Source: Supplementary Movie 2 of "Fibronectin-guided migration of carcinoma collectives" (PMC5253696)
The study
The authors plate human head and neck squamous carcinoma cells on de-cellularized extracellular matrix made by immortalized human skin fibroblasts (TIFs), film them, and test which matrix-binding integrins play a part in the movement of cell groups.

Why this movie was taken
It is part of the integrin-blocking tests. CAL33 cells were left to adhere to the TIF-derived matrix for 12 h, then given a function-blocking antibody against integrin αvβ6 (clone 6.3G9, 45 µg/ml in the matching figure). Single panel, apparently the treated cells; no untreated control is shown alongside. Phase contrast, 10x objective, no fluorescent marker. One image every 5 min for 6 h; the printed clock (hours:minutes) runs from 00:00 to 06:00, and 00:00 is probably about the time of antibody addition, though this is not stated. White scale bar at bottom right, length not given.

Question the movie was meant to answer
How do CAL33 cells and cell clusters on the fibroblast matrix behave, in movement and shape, when integrin αvβ6 is blocked?

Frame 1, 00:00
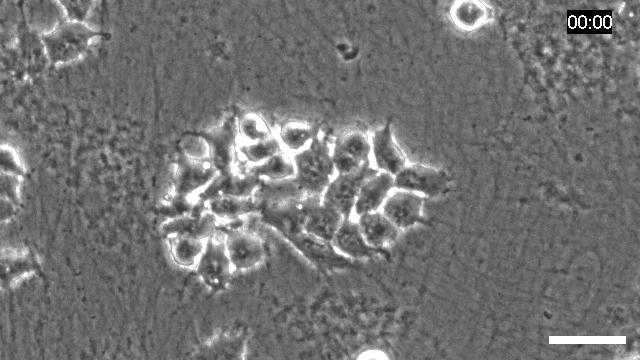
CAL33 carcinoma cells are sitting on a mat of matrix left behind by skin fibroblasts, whose fine fibrils show faintly as streaks across the open ground. Such matrices are typically rich in fibronectin. Epithelial carcinoma cells grip them through integrins, which link the fibrils to actin so that edge cells can protrude and pull, while cadherin junctions pass force between neighbours and let a group move as one. Integrin αvβ6, an epithelial receptor, binds RGD sites in fibronectin and in latent TGF-β. Antibody 6.3G9 blocks that binding, so the test is whether the cells still hold, spread and move using their other integrins, such as α5β1.

After 12 h of adhesion, the cells have gathered into an island of roughly 25, with parts of other groups at the field's margins. Most are flattened and polygonal, with dark, low bodies, so they are well attached. Bright seams between many of them suggest thick or loosely apposed borders rather than a tight sheet. Several rim cells extend short, pointed processes onto the matrix, and one long cell stretches along the lower edge, probably under tension. A few along the upper side are rounded and bright, so less spread, or possibly preparing to divide. No single front dominates, and one frame cannot show direction or any antibody effect.

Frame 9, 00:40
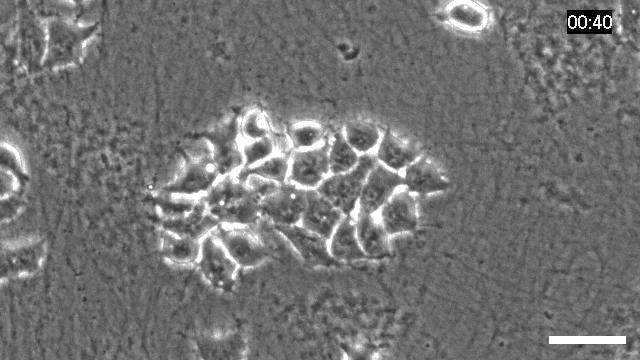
The island is remodelling from within rather than travelling. Its two ends stay nearly in place over 40 min, while cells in its middle and far half change shape and slide against one another, with bright borders and gaps between them shifting from frame to frame. Junctions here therefore seem able to give and re-form without the group coming apart.

The rim is also smoothing on that far half: the upper cell with a tall spike draws it in and settles against its neighbours, and the lower rim cells line up into a more even edge. Actomyosin tension carried along linked rim cells could do this, as could weaker grip at protrusion tips, but neither is visible here. Short processes persist elsewhere.

Cells stay flattened and attached, so if the antibody is already acting, other integrins are probably holding them. A lone round cell beyond the island elongates. The bright upper-side cells have not divided. Without a control, none of this can be assigned to αvβ6 blockade.

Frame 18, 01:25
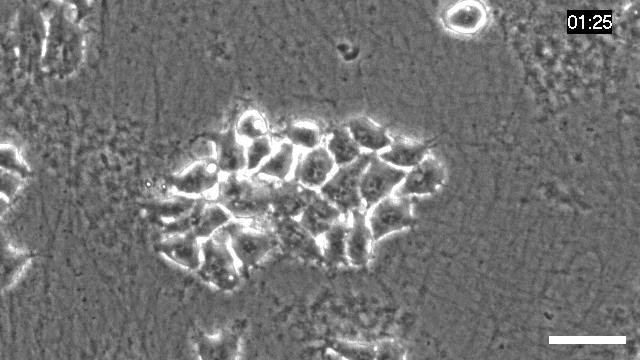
The island still trades places internally instead of migrating: its outline stays over the same matrix while individual cells exchange shape. The long, slanted cell on the lower edge shortens into a compact polygon, mostly after 01:10, and the narrow cells beside it bunch upright as that stretch of rim draws inward. This fits release of tension or a weakened hold at the cell's end, with junctions keeping it in the group. In the upper middle, bright seams widen as a squarish cell becomes rounder, so apposition is loosening locally without separation.

Protrusions turn over. The pointed cell at the far tip replaces its spike with a broad, curved edge, while its upper neighbour extends a thin process. A rounded lower rim cell at the opposite end flattens, so spreading still occurs.

The lone cell has rounded again; its elongation did not lead to sustained spreading. The bright upper cells remain undivided after 85 min, making mitotic rounding less likely. An αvβ6-specific effect remains unresolved.

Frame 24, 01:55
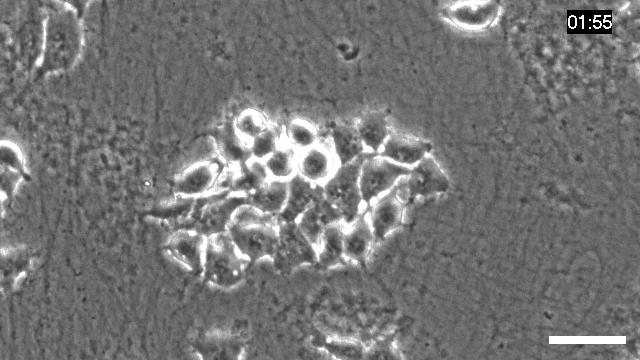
A patch of the island is now rounding up while the cells around it stay spread. The squarish upper-middle cell, whose seams were widening earlier, keeps its angular outline until about 01:45, then draws into a near-sphere with a strong phase halo by 01:55, so it has become taller and less spread. Its triangular neighbour shrinks and rounds more gradually, and the bright upper-rim cell beside it also becomes more compact. Cortical actomyosin contraction with loss of matrix grip would explain this. The fast rounding of the first cell could also be mitotic entry, but no chromosomes or division are visible. Neighbours rounding together points to a shared local cause, perhaps weaker adhesion, though αvβ6 blockade cannot be singled out.

Elsewhere grip persists. The far-tip cell trades its broad curved edge for a pointed corner as its neighbour's thin process withdraws. At the opposite end, a slender cell pushes a tapered process onto the matrix, and an upper-rim cell flattens outward. The lone cell elongates again, so its rounding was not permanent. The island as a whole still does not travel.

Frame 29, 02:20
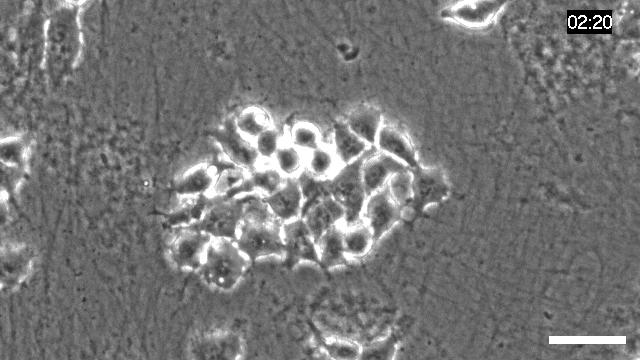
The rounded patch at the top of the island keeps contracting without breaking away. The cell that rounded by 01:55 becomes more compact, its dark body shrinking to about half its 01:50 area by 02:20, and the formerly triangular neighbour now matches it, with their halos merging. Loss of matrix grip under cortical tension would do this to both cells. Mitosis remains as likely for the first, because a cell that stands taller on its spindle also looks narrower from above; half an hour of smooth rounding without cleavage does not decide between them.

Spreading is also being given up elsewhere. The slender cell pulls its tapered process back toward the island, and a lower-rim cell beside the small upright group rounds up. Interior cells gain sharper, bowed outlines, suggesting tension or looser apposition.

Some cells still protrude: an upper-rim cell broadens onto the matrix, and the far-tip cell blunts its corner into a wider edge while its upper neighbour swings inward. Grip is therefore uneven rather than absent. The island holds together and does not travel; blockade may contribute, but cannot be isolated.

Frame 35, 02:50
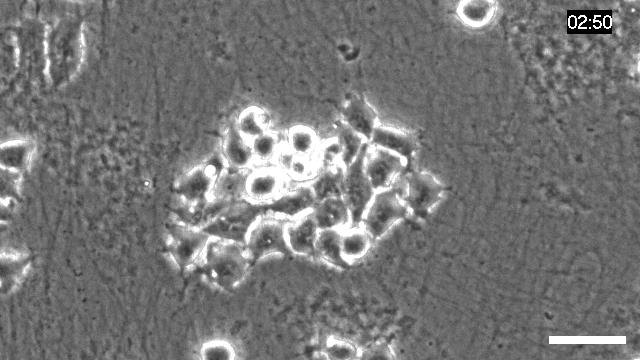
The first cell of the upper patch to round probably divides now. It stays an intact sphere from 01:50 to 02:35, turns grainy at 02:40, stretches across the patch at 02:45, and by 02:50 two small dark bodies lie on opposite sides of a bright dome. About 50 min of rounding followed by two bodies fits mitosis and cleavage, although overlapping halos hide any furrow and blebbing or respreading could mimic it. The triangular neighbour loses its round outline, turns angular and becomes partly hidden behind one of the bodies.

Other cells enter the rounded state. Beneath the patch, an elongated interior cell draws in over about 25 min into a large, smooth oval. A cell in the lower-margin group goes from flat to spherical between 02:45 and 02:50, and the lone cell shortens. Contraction with reduced grip or mitotic entry would fit each; the lone cell has already rounded and elongated before.

Grip and pulling persist nearby. Interior cells below the oval stretch lengthwise, an upper-rim cell extends a pointed process, and lower-rim cells sharpen into arched, spiky edges, probably under tension. The island neither travels nor scatters, and αvβ6 dependence remains unresolved.

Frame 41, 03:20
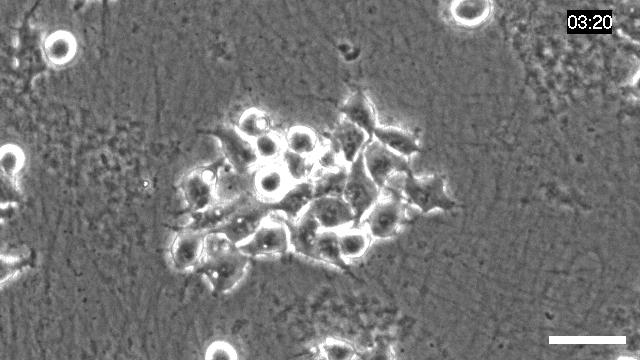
Several cells now hold a smooth, rounded form for tens of minutes, while two products of the upper patch settle. The two small dark bodies persist: one lies against the triangular neighbour, which reappears beside it as a low, angular wedge from about 03:05, and the other becomes angular on the far side. Their survival and re-flattening argue against apoptosis and fit daughters re-adhering. The large oval tightens into a sphere by about 03:05 and stays one without cleaving; mitosis or contraction with lost grip would both explain it.

In groups at the field's margin, a spread, elongated cell collapses into a sphere mostly between 02:55 and 03:05, and a triangular one rounds between 02:50 and 03:00. Shared loss of adhesion or near-simultaneous mitotic entry would fit. The bright upper-rim cell carries a round refractile inclusion beside its nucleus, present since the first frame, so it is probably a vacuole or an engulfed body rather than a bleb.

Many island cells keep gripping: the far-tip cell extends a pointed process, a thin lamella fans out at the opposite upper rim after 03:15, and lower-rim cells reshape along a smoother edge. The island stays together, with no net travel.

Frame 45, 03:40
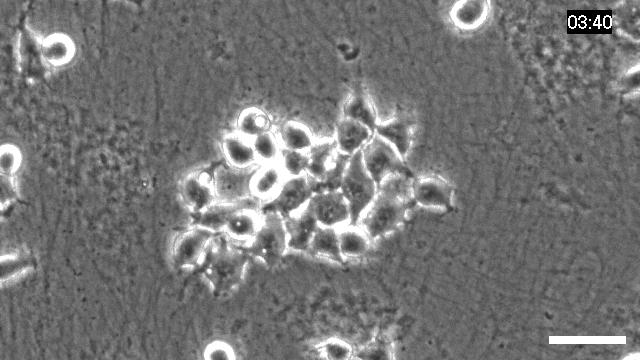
The round cell in the upper patch seems to be dividing. It stays a smooth sphere from about 03:05 to 03:35, then by 03:40 stretches into an oval with an elongated dark centre. That sequence fits metaphase rounding followed by anaphase elongation. No cleavage furrow or separated chromosomes are visible yet, and shape change on the way to respreading remains possible.

Other cells have only just lost their spreading. The slanted upper-rim cell beside the patch holds its tapered process until 03:35, then pulls in and rounds within 5 min; a lower interior cell gains its halo more gradually from 03:30. The far-tip cell also withdraws its spike and becomes compact. Contraction outcompeting matrix grip probably explains the slower changes; the abrupt one could also be mitotic entry.

Adhesion is regained nearby: the bright lower-rim cell loses part of its halo as it flattens into a blunt polygon, and an upper cell toward the far tip fans outward. The ragged patch cell blebs around 03:25, then quietens. The island still does not travel, and αvβ6 dependence remains untested here.

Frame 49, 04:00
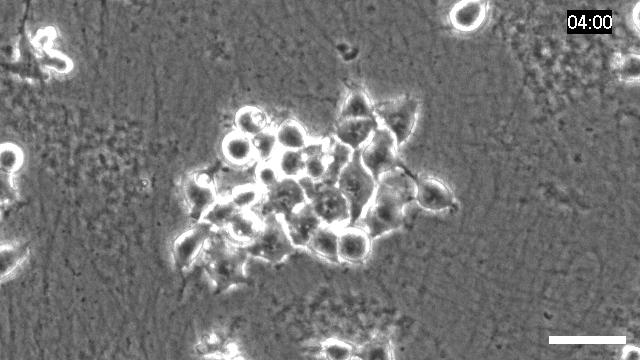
The round cell in the upper patch completes division, so its rounding was mitotic. From the stretched oval at 03:40 it pinches into two bodies by 03:45, as a contractile actomyosin ring would do. By 03:50 the daughters are apart: one stays small and round against the patch while the other elongates beside interior cells. In the group at the upper margin, a sphere held since about 03:05 also splits into two lobes by 03:50, probably another division.

The cell in the lower-margin group, spherical since 02:50, probably divides too, partly beyond the field. At 03:45 it is suddenly a smaller ring with a second bright body at the field's edge, and from 03:50 to 04:00 it breaks into small bright lobes. Blebbing of a new daughter would explain these; apoptosis is possible. Three rounded cells changing together points to mitosis rather than a common loss of adhesion, since mitotic cells normally weaken their integrin hold as they round [PMC10104879].

A lower-rim cell rounds, and the slanted upper-rim cell is now a smooth sphere; either could be entering mitosis. Grip persists elsewhere: a cell near the far tip fans outward, and the tip cell stays tethered to the island. The antibody's role remains unresolved.

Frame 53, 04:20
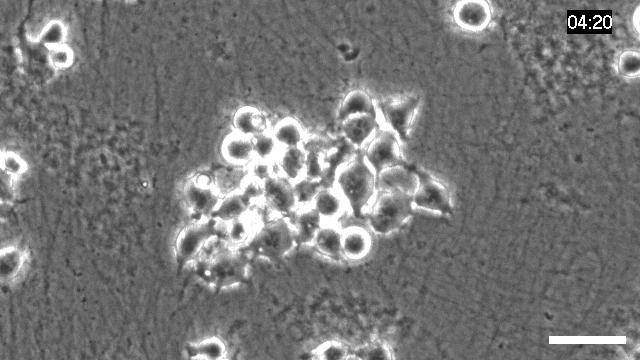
More interior cells are now giving up their spread shape, so the island is becoming a looser cluster of taller cells without moving. A broad, flat cell in the lower middle holds its outline until 04:05, then draws in within about 5 min and is a compact, rounded body by 04:15, opening a bright gap beside its spindle-shaped neighbour. Cortical contraction with loss of matrix grip would explain this, as would early mitotic rounding. The lower-rim cell becomes a smooth sphere by 04:10 and is a mitosis candidate; the upper-rim sphere broadens slightly but has not cleaved.

At the field's margins, cells are leaving the rounded state. The lobed lower-margin cell smooths and sends out a short process by 04:10, as a re-adhering daughter would, so apoptosis looks unlikely. A left-margin sphere, round since about 03:00, widens at 04:05 and is replaced by a clearly smaller body by 04:10; division with a partner outside the field is probable. The two lobes in the upper-margin group settle into distinct bodies, one tapering as it elongates, which supports division there.

The far-tip cell flattens into an angular shape, so grip persists. αvβ6 dependence cannot be judged from these cells alone.

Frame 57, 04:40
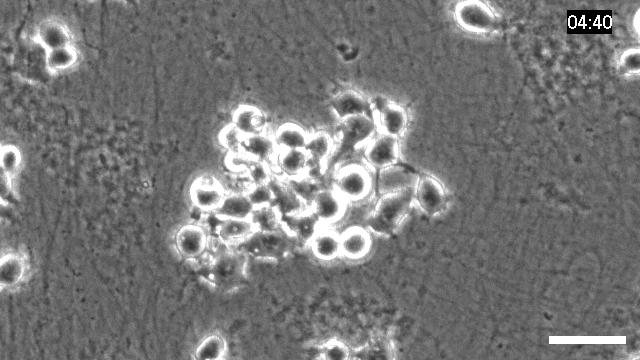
Loss of spreading has now reached cells at both ends of the island as well as its middle. The large angular interior cell, still tapered at 04:20, becomes a strongly haloed sphere within 5 min and stays one to 04:40. At the opposite end, two rim cells round more gradually, while the triangular upper cell and the far-tip cell withdraw their points. Cortical tension exceeding matrix grip would explain this spread, although any single fast, smooth sphere could be mitotic. On the lower rim, the earlier sphere has not cleaved, and its neighbour now rounds against it.

The upper-rim sphere stays smooth until about 04:30, then breaks into two bright, curved lobes by 04:40. An hour of rounding makes division plausible, but blebbing looks similar.

Grip still recovers locally: the domed cell at the top flattens and its neighbour extends a process inward, while a round cell beyond the island elongates. The island neither travels nor scatters, so cell–cell attachment probably outlasts spreading; αvβ6 dependence remains unresolved.

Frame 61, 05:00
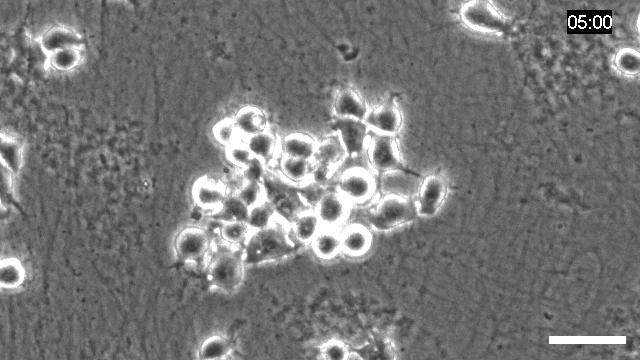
Loss of spreading and its recovery now run side by side, so grip is changing cell by cell instead of failing throughout the island. At the far-tip end, the upper interior cell pulls in its long tail by 04:45 and becomes a wedge, while a thin, straight strand bridging two neighbours fades steadily from 04:40 to 05:00 without visibly snapping. Contraction and thinning of the processes between cells would explain both. By contrast, the broad lower-rim cell spreads into a triangle with a straight, probably tensioned edge and a tapered corner, and a left-margin cell flattens from round to spindle-shaped.

In the upper patch, the two bright lobes resolve into separate small bodies with dark centres, so division now looks likelier than blebbing; the parent had been round for about an hour. The large interior sphere and the paired lower-rim spheres remain uncleaved after 25 to 50 min. The cell that did divide in the patch was rounded for about as long, so all three remain mitosis candidates, and simple loss of spreading is the alternative. Another margin cell rounds by 04:50.

The island still holds its place, with αvβ6 dependence unresolved.

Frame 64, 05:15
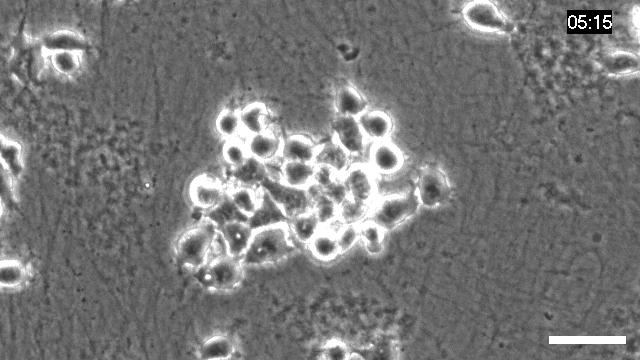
At least one of the rounded lower cells divides, and its neighbours probably follow. On the lower rim, the outer sphere of the pair stretches into a capsule by 05:05, then becomes two separate bodies by 05:10, as expected of anaphase elongation and actomyosin-ring cleavage after about 55 min of rounding. By 05:15 both daughters are losing their smooth outlines, and the outer one bulges, probably blebbing as it begins to re-adhere. Its partner is still an uncleaved sphere.

In the interior, the round lower-middle cell, rounded since 04:10, draws out at 05:10 into a body with two dark parts, which become separate, irregular pieces by 05:15. Division after an hour of rounding is the likeliest reading, although crowding hides the furrow. The large sphere above it turns into a long, grainy oval by 05:15, which fits anaphase elongation or the start of respreading.

Toward the far tip, two upper cells withdraw their points and round by 05:10, one losing its long tail, so contraction still beats grip there, or they too are entering mitosis. The far-tip cell itself flattens, interior cells at the opposite end become broader and angular, and a right-margin cell spreads into a spindle. Adhesion thus remains recoverable, and the island stays put.

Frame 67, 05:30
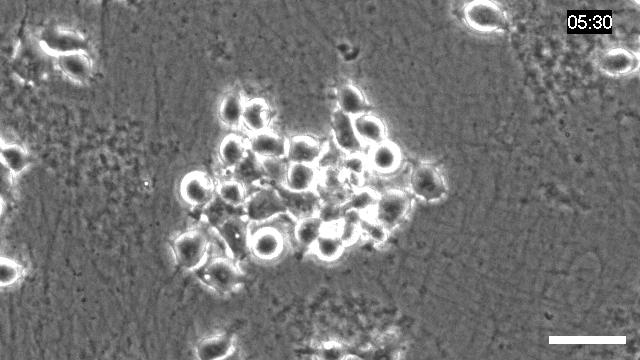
The lower-rim cell that had just spread into a broad triangle now gives up that shape. It keeps its corners until about 05:20, rounds by 05:25 and is a smooth sphere by 05:30, so losing its spread form takes about 10 min. This speed and smoothness suit mitotic entry, but contraction with lost matrix grip remains possible. The triangular interior cell above it broadens, with an arched edge facing the vacated space, so neighbours stay spread while it rounds.

The large interior cell, round from 04:25 to 05:10, probably divided: its grainy oval gives way by 05:20 to two separate bodies, which then flatten or become lobed.

The lower-rim daughters lie lower and ragged, and the small upper-patch cells broaden, so the matrix still supports re-adhesion after division. At the island's opposite end from the far tip, a rim cell that has been rounded since about 04:35 becomes more evenly spherical, with its dark body drawn to the centre, and has not cleaved. One of the cells beside the far tip also stays a sphere. Cell cycling explains some rounding without requiring αvβ6 blockade; the island stays put.

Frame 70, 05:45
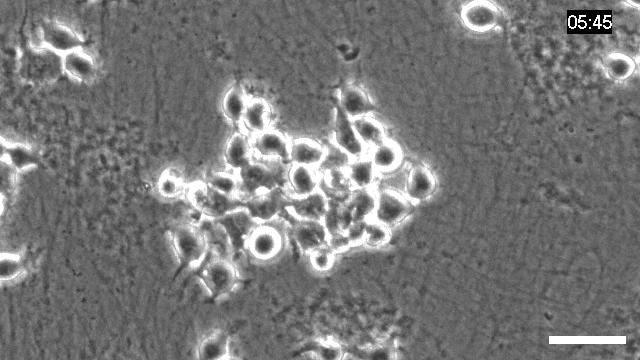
The sphere at the end opposite the far tip divides, so its rounding was mitotic. It stays round at 05:35, widens into a capsule with an elongated dark centre by 05:40, and is two small bodies by 05:45, one beyond the rim and one against the island. This fits anaphase elongation followed by actomyosin-ring cleavage.

The uncleaved lower-rim partner also changes abruptly, from a wide, strongly haloed cap at 05:40 to a much smaller round body outside the rim at 05:45. Division is likely, but a second daughter cannot be picked out, so contraction or a large bleb remains possible. The former triangle stays a smooth sphere.

Elsewhere, grip is still changing cell by cell. The far-tip cell draws in from a flat shape to a compact teardrop and the right-margin spindle rounds, whereas interior cells broaden and an upper cell tapers upward. Division and re-adhesion continue without island travel; αvβ6 dependence remains unresolved.

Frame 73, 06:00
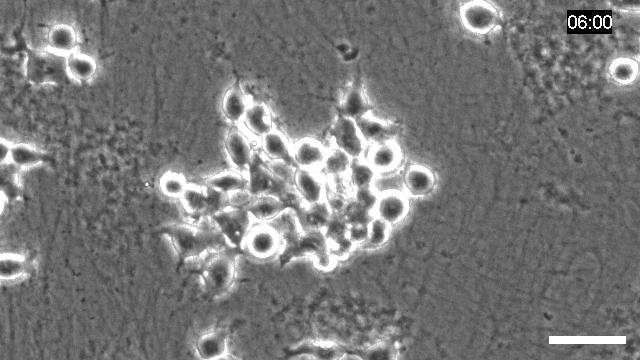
The movie ends with cells still letting go and regaining hold side by side. At the end opposite the far tip, the inner new daughter settles from bright lobes into a low, angular cell by 05:55, while its sister stays round. On the lower rim, a cell spreads into an arched fan with a pointed foot by 06:00. The small round body beside it loses its dark centre by 05:55 and becomes a curved lobe joined to the rim, so a retracting bleb now looks as plausible as a daughter.

Elsewhere contraction probably exceeds grip: the angular rim cell near the far tip rounds by about 05:55, the tip cell tightens, and an upper-left margin cell rounds. The former triangle and a cell beside the far tip remain uncleaved spheres after 30 to 50 min, still consistent with mitosis.

Over six hours the island became a looser cluster of taller cells, kept cycling, and neither migrated nor scattered. In the study's companion movie without antibody, the same cells stay flat and a leading group streams out by more than two scale-bar lengths. That contrast fits αvβ6 blockade weakening grip and travel, but one field of each cannot prove it.

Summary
CAL33 cells hold fibroblast matrix through integrins, while actomyosin pulls against that grip and, as in other epithelia, junctions share force between neighbours. At 00:00 about 25 mostly flat, polygonal cells formed an island. To about 01:45 they exchanged shape and short protrusions, but the group did not travel. From 01:45 an upper patch rounded; rounding spread to other cells by 02:50 and to both ends of the island by 04:40. Bright halos, a sign of tall cells, rose from about 13% of the island's area to about 30% at 05:00. Mitosis accounts for many of the smooth spheres: cells divided at 03:40–03:50, 05:05–05:10 and 05:40–05:45, with probable divisions at 02:40–02:50, 03:45–03:50, 04:05, 04:40–05:00 and 05:10–05:20. Weak or outcompeted matrix grip probably explains the less complete, reversible rounding. Several cells, including some daughters, spread again. By 06:00 the island was looser, more indented and made of taller cells, yet still together over the same matrix.

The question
The movie shows the behaviour under antibody clearly: cells protrude, reshape, round and divide, while the island neither migrates nor scatters. Its centre never moves more than about a quarter of a scale bar. In the companion movie without antibody, filmed for the same six hours, cells stay mostly flat (halos 7–10% of the group) and a leading group streams out over more than two scale-bar lengths, still joined to cells behind. The contrast fits a role for αvβ6 in grip and group travel, and in other work oral carcinoma cells use this integrin to adhere and migrate [PMC2376166]. It is not proof: each condition is one field, the groups differ in size and shape, no pre-treatment period or control antibody is shown, and the companion anti-α9β1 movie also shows little group travel. Other integrins probably maintain the remaining hold; phase contrast cannot identify them.

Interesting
1. Smooth, strongly haloed spheres that can be followed mostly end in two bodies after about 50–70 min, and divisions cluster after 02:40. Partial synchrony, slow mitosis or chance is possible. I am fairly sure of the pattern, not of any link to the antibody. Filming H2B-labelled cells with blocking or control antibody would time mitotic entry and exit.

2. Incomplete rounding behaves differently: the lone cell shortens and elongates repeatedly without dividing, and the far-tip cell loses and regains its points. Partial adhesion loss can trigger cortical contraction in interphase cells [PMC10165398], so weakened grip could act this way here. My confidence is moderate for the distinction, low for the cause. Labelled actin and paxillin with a cell-cycle reporter and myosin inhibition would test it.

3. The island loses spreading before cohesion. Mitotic cells in other work weaken matrix adhesion but strengthen adhesion to neighbours [PMC10104879], which may help hold the cluster together. My confidence is moderate for the pattern, low for the mechanism. E-cadherin imaging, calcium-junction disruption and traction-force measurement, with and without antibody, would separate the two adhesions.

